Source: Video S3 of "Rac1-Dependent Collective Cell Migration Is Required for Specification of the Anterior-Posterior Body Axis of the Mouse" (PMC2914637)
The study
The authors use live imaging and conditional mutants to examine the behaviour of anterior visceral endoderm (AVE) cells in the early mouse embryo, and test what the small GTPase Rac1 does in them. The visceral endoderm is a single-layered epithelium surrounding the epiblast.

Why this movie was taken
It is part of the description of normal AVE cells, filmed more often than the authors' confocal movies (one frame per 10 min). A wild-type embryo was dissected at about e5.6 and kept in culture. The Hex-GFP transgene labels AVE cells; bright areas in the single greyscale panel are GFP signal. Some AVE cells may not express it, and unlabelled cells are not seen directly. Imaging is widefield epifluorescence, so out-of-focus light is present. Frames are 1 min apart for 3 h (180 frames), aligned using the distal end of the embryo as reference. In a related figure made from stills of this movie, the distal border is at the bottom. No clock or scale bar is visible in the frames supplied.

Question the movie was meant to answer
What do the outlines, shapes and positions of Hex-GFP cells do over time when sampled every minute?

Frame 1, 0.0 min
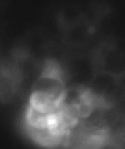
The Hex-GFP cells here belong to the anterior visceral endoderm (AVE), a specialised group within the single-layered epithelium that wraps the epiblast. In other work, these cells arise at the distal tip around e5.5, then migrate up one side over a few hours and stop near the epiblast–extraembryonic ectoderm boundary. By secreting Nodal and Wnt antagonists such as Cer1, Lefty1 and Dkk1, they help pattern the underlying epiblast as anterior. They must travel within an intact epithelium, and Rac1, which drives branched actin assembly, is a candidate for powering their protrusions. This embryo is wild type, so the movie asks how normal cells change shape and position minute by minute.

At the start, most of the labelled cells sit together in the distal region, where their GFP merges into a crowded cluster with uneven brightness, probably reflecting differences in expression, cell thickness and overlap in widefield. A fainter tapering signal lies proximal to the cluster across a dim, rounded area; it could be a leading cell or an extension of one, and the dim area an unlabelled cell or a large vacuole. Weaker labelled cells lie to the side. The arrangement fits cells at or just leaving the tip, but one frame cannot show migration or its direction.

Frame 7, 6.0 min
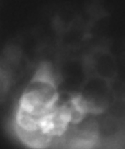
The labelled AVE cells are remodelling their outlines and contents from minute to minute without yet advancing proximally. The whole cluster shifts sideways and slightly distally, but neighbouring dim areas shift with it, so this is mostly residual embryo drift or rotation rather than migration.

Within the cluster, the brightest patch changes from compact to spread out to irregular and split. On the side facing the lateral labelled cells, a previously weak area brightens from about 3 min and gains a distinct, angular border. Cortical actomyosin activity and small protrusions could reshape cells this fast, as could a bulging cell surface, but a small focus change would also sharpen borders and brighten patches.

The proximal tapering extension persists without clearly lengthening, so it is a lasting feature rather than a brief protrusion. The dim rounded area beneath it also keeps its smooth edge, which fits a large vacuole, common in visceral endoderm, though an unlabelled cell remains possible.

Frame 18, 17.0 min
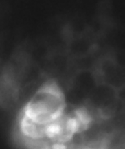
The Hex-GFP cells change contour faster than they change place, and the clearest event is a protrusion pointing distally, away from the expected migration route. At 8 min a small nub appears at the distal edge of the brightest patch. By 10 min it is a swollen lobe on a thin neck, and from 12 min it is a separate bright spot. It then keeps a nearly constant distance from the patch, so it formed within minutes and stalled. Actin-driven extension or a pressure-driven bleb could act this fast, but a shed fragment or cytoplasm squeezed between neighbours is also possible; GFP alone cannot tell.

Toward the lateral cells, the angular area condenses into a compact spot that persists, probably as cytoplasm gathers or the cell thickens.

The proximal extension becomes shorter and blunter, capping the dim area. Its rim now looks continuous around it, favouring a vacuole inside one cell. The cluster's further distal shift is shared by the surrounding dim areas, so it still shows no migration.

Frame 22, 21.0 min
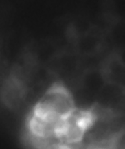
The labelled cells are redistributing their contents and edges while the cluster as a whole stays put, and the most active site is now its lateral flank. There, the compact spot formed earlier closes the gap to the neighbouring lateral lobe. By 21 min the two form one bright, angular mass, while a greyer area opens between the spot and the central patch. Cytoplasm moving within one cell could do this, as could two cells pressing together; GFP does not show the boundary.

A faint, thin projection from this mass points proximally and laterally from about 18 min and is still present at 21 min. It could be a short protrusion, though it is too dim to identify its cell or call it migratory.

The central patch dims relative to the lateral spot, perhaps because that cell thins or moves out of focus. The distal spot remains stalled, and the vacuole-like area and its proximal cap persist without advancing. The sideways shift is shared by the surrounding tissue, so it is drift.

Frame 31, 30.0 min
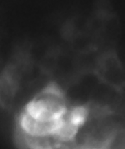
The AVE cells keep rearranging internally without net advance, and labelled cytoplasm is now building up around the vacuole-like area. The oblique bar beside that area joins the central patch by 22 min. By 30 min they form a curved band continuing along the cluster's distal edge, so these cells are probably reshaping against one another, although GFP cannot show their boundaries.

The neighbouring cell on the other flank becomes brighter and rounder, most clearly from 28 min, as the dim area shrinks to a thin arc beneath the proximal cap. A vacuole flattening or a cell bulging over it could explain this; out-of-focus light filling it in is also possible. The cap turns more pointed but gains no ground.

The distal spot, now at the very edge of the field, fades sharply between 24 and 26 min and stays weak, so it was not a lasting extension; retraction or loss of focus would both fit. The lateral mass becomes more compact, but its thin projection does not go away: it stays as a faint spike at the same corner, clear at 25–26 and 28 min and weaker at 30 min. A long-lived, slender extension that has stopped growing would fit, with no sign yet that it leads a migrating front.

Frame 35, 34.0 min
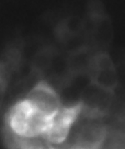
The lateral AVE cell or cells are now enlarging their protrusion, proximally and sideways, from the same corner that has carried a faint, thin spike since 18 min. The compact mass there gains a pointed corner by 31 min and draws out into a tapered extension by 33–34 min, as its bright spot dims and spreads. Its tip moves away from that spot while the surrounding tissue drifts the other way, so drift does not explain the lengthening. Renewed actin assembly at this edge is plausible, perhaps Rac1-dependent, but GFP shows only the outline. Since the spike never fully left, this looks less like a new protrusion than like cytoplasm filling and broadening one that was already in place, which marks this corner as a persistently active edge.

The vacuole-like area reopens into a broad grey dome under the cap, so its earlier narrowing was reversible, whether from shape change or focus. The cell on the opposite flank becomes rounder and more distinct, and a greyer zone interrupts the curved distal band. The cluster still makes no clear proximal advance.

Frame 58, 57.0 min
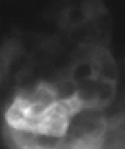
The lateral AVE cell or cells are now sustaining their protrusion, and labelled cytoplasm is filling it. The extension has lasted more than 20 min, and its neck broadens between 46 and 57 min into a body with a rounded, weaker-GFP interior, possibly a vacuole. The slender tip turns proximally, wedged beside a dim, rounded neighbour, as if following a junction between cells. Its proximal gain is largely matched by adjacent tissue, so the protrusion is stable but not yet migrating. Actin assembly could maintain it, but GFP cannot show that.

Behind it, the lateral and central bright patches disperse into an angular mass with several small dim spots. The notch and lobe on the cluster's distal side flatten by 46–49 min, so these cells are probably packing closer together or spreading.

The large vacuole-like dome persists to 53 min, then looks narrower at 54 min, broad again at 55–56 min and narrow at 57 min, when a small dim circle appears distal to it. A vacuole is unlikely to empty and refill that fast, so a shift in the focal plane is the simpler reading, and splitting or emptying is not supported.

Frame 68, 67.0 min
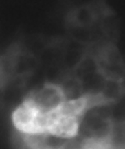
The lateral AVE cell or cells keep their protrusion, but its leading end is remodelling rather than advancing. The slender proximal point seen at 57 min has become a blunt, broad end by 67 min, and the sideways shift matches that of neighbouring tissue. A fainter, tapering strip beyond it, already present at 57 min, stands out more; it could be a thin, weakly labelled extension or another cell. The protrusion's base therefore outlasts the shape of its tip, consistent with local actin turnover, although GFP cannot show actin.

The vacuole-like area is again one large rounded dome by 62 min, taking in the small dim circle distal to it. Through this stretch the cluster as a whole tends to return to a similar look every three to four minutes, as expected if the focal plane moves back and forth. The dome's changes of width therefore say little about the vacuole beyond its survival, and the oblique band of bright cytoplasm beside it at 64–65 min may come from the same alternation. The lateral body becomes more mottled, as small GFP-excluding vesicles rearrange or come into focus, while the cluster gains no clear proximal ground.

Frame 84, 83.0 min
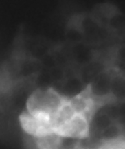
The lateral AVE cell or cells have sent out a new protrusion, this time pointing directly proximally. A small point rises from the proximal corner of the lateral body at about 75 min, then sharpens and lengthens through 80 min, remaining prominent at 83 min. It fits between dim, rounded neighbours, which do not shift proximally with it, so drift cannot explain it. Local actin assembly, possibly Rac1-dependent, could push it along a cell junction, but the cluster's distal edge has not followed, so the body is not yet migrating. The weaker lateral strip persists, so more than one extension can coexist here.

Behind the new point, the lateral body resolves into rounded, GFP-poor compartments outlined by brighter cytoplasm, probably enlarging or rearranging vacuoles, though sharper focus could contribute.

A cleft between the large vacuole-like dome and the neighbouring flank lobe shows at 75, 79 and 82–83 min and fills in between, in step with the rest of the cluster. This four-minute alternation is most simply a moving focal plane, so the cleft is probably a standing cell boundary seen at one depth. The oblique stretching and compacting of the brightest cytoplasm follows the same rhythm and need not be cytoplasm on the move. The proximal point is visible in both views, so it is a real extension.

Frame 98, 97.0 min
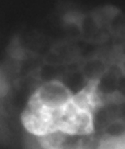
The lateral AVE cell or cells keep their proximal protrusion, but its tip remodels. The extension stays sharp to 90 min, then its end frays at 92 min and broadens into a blunt, brighter projection by 97 min, still wedged between dim neighbours. A base that outlasts its tip's shape, as happened with the earlier extension, suggests a persistent active edge, possibly maintained by actin turnover. The weaker lateral strip fades beyond its base. The small proximal shift is largely shared by surrounding tissue, so the cell bodies have not clearly migrated.

Within the lateral body, GFP-poor compartments are sharply ringed at 85–90 min, then less regular as bright cytoplasm gathers between them. Vacuoles moving or being squeezed would fit; focus may sharpen the rims.

The cleft beside the large dome keeps returning, at 86–87, 90–91 and 94–95 min, and is filled in at 84–85, 88–89, 92–93 and 96–97 min. A dim gap between flank and lateral bodies shows in the opposite phase, clearest at 88 min. Two features taking turns every four minutes fit two boundaries lying at different depths as focus shifts, so both remain candidates for cell borders. The flank's compact bright patch also comes and goes with this rhythm, although it is weaker overall by 97 min.

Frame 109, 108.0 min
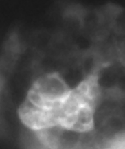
The lateral AVE cell or cells are now reaching well beyond their blunt front by sending out a slender process. From about 99 min the tip draws out proximally, and by 102–104 min it curves over the proximal side of the dim, rounded neighbour and ends in a small bright spot. Extension then slows, with the tip keeping its place to 108 min. It gains several times more ground than the neighbour's small proximal shift, so drift cannot explain it. A thin process hugging a neighbour fits actin-driven exploration along a cell junction, possibly Rac1-dependent, with cytoplasm collecting at its end. The cluster's distal edge moves only about as far as surrounding tissue, so the cell bodies still lag behind.

Within the cluster, the large vacuole-like dome persists while bright cytoplasm gathers along its distal side. A GFP-poor, ringed compartment stands out in the lateral body from 102 min. Another appears beside the dome at 104 and 108 min but not at 106 min, returning together with the flank cleft at 99, 103–104 and 108 min. It is probably a small, stationary vacuole sampled at one focal depth; the process itself stays visible whichever view is in focus.

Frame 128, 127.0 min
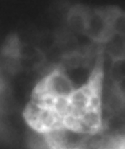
The lateral AVE cell or cells are exchanging a curved, exploratory process for a straighter extension directed proximally. The process forks at 111 min, and by 114 min its sideways branch, with the bright tip, has gone while the proximal branch remains. Selective retraction and stabilisation would fit, possibly through local actin turnover. From 118 min the extension narrows into a long spike, and the cell's lateral edge straightens from its base to the spike, as if under tension. A faint strand continues to weak signal farther proximally; it may be a thin continuation or another cell's border, so the true tip is uncertain. The cluster's distal edge has not followed, so the cells are elongating without their bodies migrating.

GFP-poor compartments become conspicuous across the cluster from 121 min, separated by bright cytoplasm at 127 min. Vacuoles enlarging or moving into view would fit, although better focus could contribute. The large dome looks round at 110–111, 115–116 and 123–124 min and narrower between, in the four-minute rhythm shared by the whole cluster, so these swings probably reflect focus and not a pulsing vacuole. The lost branch does not come back in later cycles, so its withdrawal is genuine.

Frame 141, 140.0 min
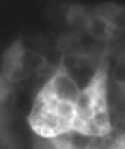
The AVE cell or cells containing the large vacuole-like dome have begun sending out their own proximal process, so the lateral flank is no longer the only active edge. The cap, blunt at 127 min, narrows to a point by 134 min, and by 136–140 min it carries a hair-thin filament between dim neighbours. Those neighbours do not shift proximally with it, so drift cannot explain the extension. A thin actin-based process exploring along cell junctions is likely, though GFP shows only cytoplasm. The dome lengthens toward the tapered cap, as if the vacuole were deforming with its cell.

The lateral spike meanwhile becomes shorter and broader, with only a faint tip by 140 min, suggesting partial retraction. The two extensions therefore appear to change independently.

The gap between them sharpens into a V opposite a deeper distal notch, strengthening the case for at least two cells meeting there. A ringed, intermediate-grey compartment distal to the dome could be a vacuole or a nucleus. The distal edge has not moved proximally, so the bodies still lag behind.

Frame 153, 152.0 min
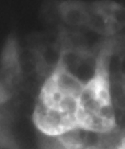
The AVE cells are now consolidating both proximal extensions, and labelled cytoplasm is concentrating behind the lateral one. That extension regains its length and definition from 142 min, then becomes a broad column as its base brightens sharply from 148 min. Its partial retraction was therefore temporary. The cell may be moving its contents forward, although local thickening could also explain the brightness.

The hair-thin process of the dome-bearing cell persists to about 146–148 min, then becomes a wider, shorter-looking wedge. Its base may be filling, or its tip withdrawing. The vacuole-like dome flattens obliquely beneath it, suggesting cytoplasm is being repacked. Both extensions flank the same rounded, dim neighbour, as expected for cells probing junctions within an epithelium.

A brighter seam joins the V-shaped gap to the distal notch by 150–152 min, strengthening the case for two cells meeting there. The distal edge shifts slightly proximally, but surrounding tissue does too, so body migration remains unproven.

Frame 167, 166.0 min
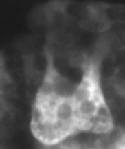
The AVE cells are lengthening along the proximodistal axis without their bodies following. In the dome-bearing cell, the wedge thins again from about 154 min into a slender process that persists to 166 min, so the earlier widening did not end its extension. Meanwhile its distal lobe sags slightly further distally than the adjacent tissue, the opposite of rear retraction.

Behind that process, a second weak-GFP zone opens beside the vacuole-like area from about 159 min, as cytoplasm on the outer side of the cell front dims until a sharp, bright border lies behind both. The vacuole-like area itself keeps its own outline, about a quarter dimmer than the new zone at 166 min, so it has not simply spread across the front. A thinning cell front, or cytoplasm moving rearward out of it, would fit. The lateral cell does the reverse: its bright streak lengthens into a broadened extension at 164–166 min, probably as cytoplasm enters or the base thickens.

A round, intermediate-grey compartment becomes distinct on each side by 164 min; these could be nuclei or vacuoles. The seam between them fades, so my evidence for a two-cell boundary is weaker, though the distal notch remains.

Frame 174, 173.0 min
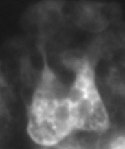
The AVE cells hold both proximal extensions while remodelling what lies behind them. The dome-bearing cell's front now tapers evenly into a hair-thin process that persists between dim neighbours, with only faint signal farther proximally. Its weak-GFP front has two parts: a smooth, intermediate-grey outer part and the old vacuole-like area on the inner side, still about a quarter dimmer at 173 min. The outer part is probably a thin, flattened cell front; in a confocal movie of another wild-type AVE cell from this study, a smooth front also lies ahead of a vacuole-filled rear across a straight border. The inner part may still be a vacuole, or a place where the cell is thinnest over its unlabelled neighbour.

In the lateral cell, the long bright streak breaks up from 170 min and settles as a compact patch nearer the base, so cytoplasm is not simply flowing forward. Passing vacuoles could displace it. A weak sideways shelf from the tip becomes clearer by 172–173 min, lying over the rounded neighbour, perhaps a renewed lateral protrusion.

The lateral round compartment elongates after 168 min, more like a vacuole being squeezed, while its counterpart keeps its shape and could be a nucleus. The main body still makes no clear proximal advance.

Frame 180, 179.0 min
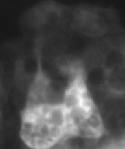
The AVE cells end the movie still extended proximally, with most of the change now in their interiors. The dome-bearing cell keeps its hair-thin process between dim neighbours, and its weak-GFP front stays sharply bounded behind, so this is a sustained cell shape. Within that front, the vacuole-like area loses most of its remaining contrast from about 174 min, so the front becomes nearly even; the vacuole may have flattened, moved or left focus. The sideways and distal shift of both cells is broadly shared by surrounding tissue, so it is mainly drift.

In the lateral cell, bright cytoplasm spreads rearward from 175 min between GFP-poor compartments. One on its inner side becomes clearly ringed, while the previously elongated one broadens, supporting squeezed, deformable vacuoles. Small dark compartments also sharpen in the dome-bearing cell's distal lobe by 179 min, although focus could contribute. The lateral shelf persists but blurs, with no clear advance.

Across three hours, these cells repeatedly extended, reshaped and partly withdrew processes, eventually holding two long proximal extensions without clear body migration. Actin turnover, possibly Rac1-dependent, probably drives this, but this wild-type movie cannot test it.

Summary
AVE cells must travel within an intact epithelium, so they have to reshape and find paths between neighbours without leaving the layer. At the start, the Hex-GFP cells form a rounded distal cluster with one short proximal cap. Until about 30 min they mainly redistribute cytoplasm; a small distal lobe appears and fades, and from 18 min the lateral corner carries a faint, lasting spike. From 31–34 min this grows into a sustained sideways-proximal extension. A new proximal point forms at 75–83 min, grows a slender, curved process by 104 min, forks at 111 min and keeps its proximal branch. The dome-bearing cell or cells follow with a hair-thin process by 136–140 min. By 179 min both fronts are long and tapered, and the cell bodies remain distal. GFP-poor compartments, probably vacuoles, come and go throughout, but between about 52 and 130 min much of this follows a four-minute rhythm across the whole cluster, most simply a moving focal plane. In other work, AVE projections arise from the basal side of the cell (PMC4216468), which would let them pass beneath neighbours. Actin assembly, which Rac1 promotes in other cells, probably drives them, but neither molecule is visible here.

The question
The movie answers this partly. Outlines change within minutes: tips sharpen, blunt, fork and partly withdraw (75–83, 92–97, 111–114 and 134–140 min), while the bases beneath them last for tens of minutes. Shapes change clearly, from a compact cluster (0 and 30 min) to pointed (83 min) and then strongly elongated cells (140 and 179 min), mostly toward proximal; the brightly labelled outline becomes roughly one and a half times as long proximodistally between 30 and 166 min. Positions are less certain. Tips advance past neighbours, but body shifts are largely shared by surrounding tissue, and alignment to the distal end does not remove all drift or rotation. I see no clear body migration; relative to proximal tissue, the body ends slightly more distal. Widefield blur, focus shifts, unlabelled neighbours and uncertain cell boundaries prevent cell counts or single-cell tracking.

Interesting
1. The hair-thin process (136–179 min) passes between dim neighbours toward faint proximal signal. It may probe a junction or contact a distant cell. I am confident it exists, but not of its role. Mosaic membrane labelling with a junction marker would show its path, and laser cutting would test whether it bears tension or guides the cell.

2. Late in the movie, when the rhythm has gone, the dome-bearing cell's front turns weak in GFP (from 159 min) and stays sharply bounded behind, while the dome within it loses contrast only after 174 min. The front may be flattening into a thin sheet while vacuoles stay in the rear. I am fairly sure of the shape change, less of the cause; the dome's earlier swings in width cannot be used as evidence of contraction. Confocal z-stacks with membrane and endosome markers, plus myosin inhibition, would help.

3. The two fronts start at different times and change independently (134–152 min), and long extension precedes body movement. Protrusion may be controlled cell by cell and separately from rear retraction. My confidence is moderate, since boundaries are uncertain. Mosaic labelling, longer filming and a Rac1 activity sensor could test this.

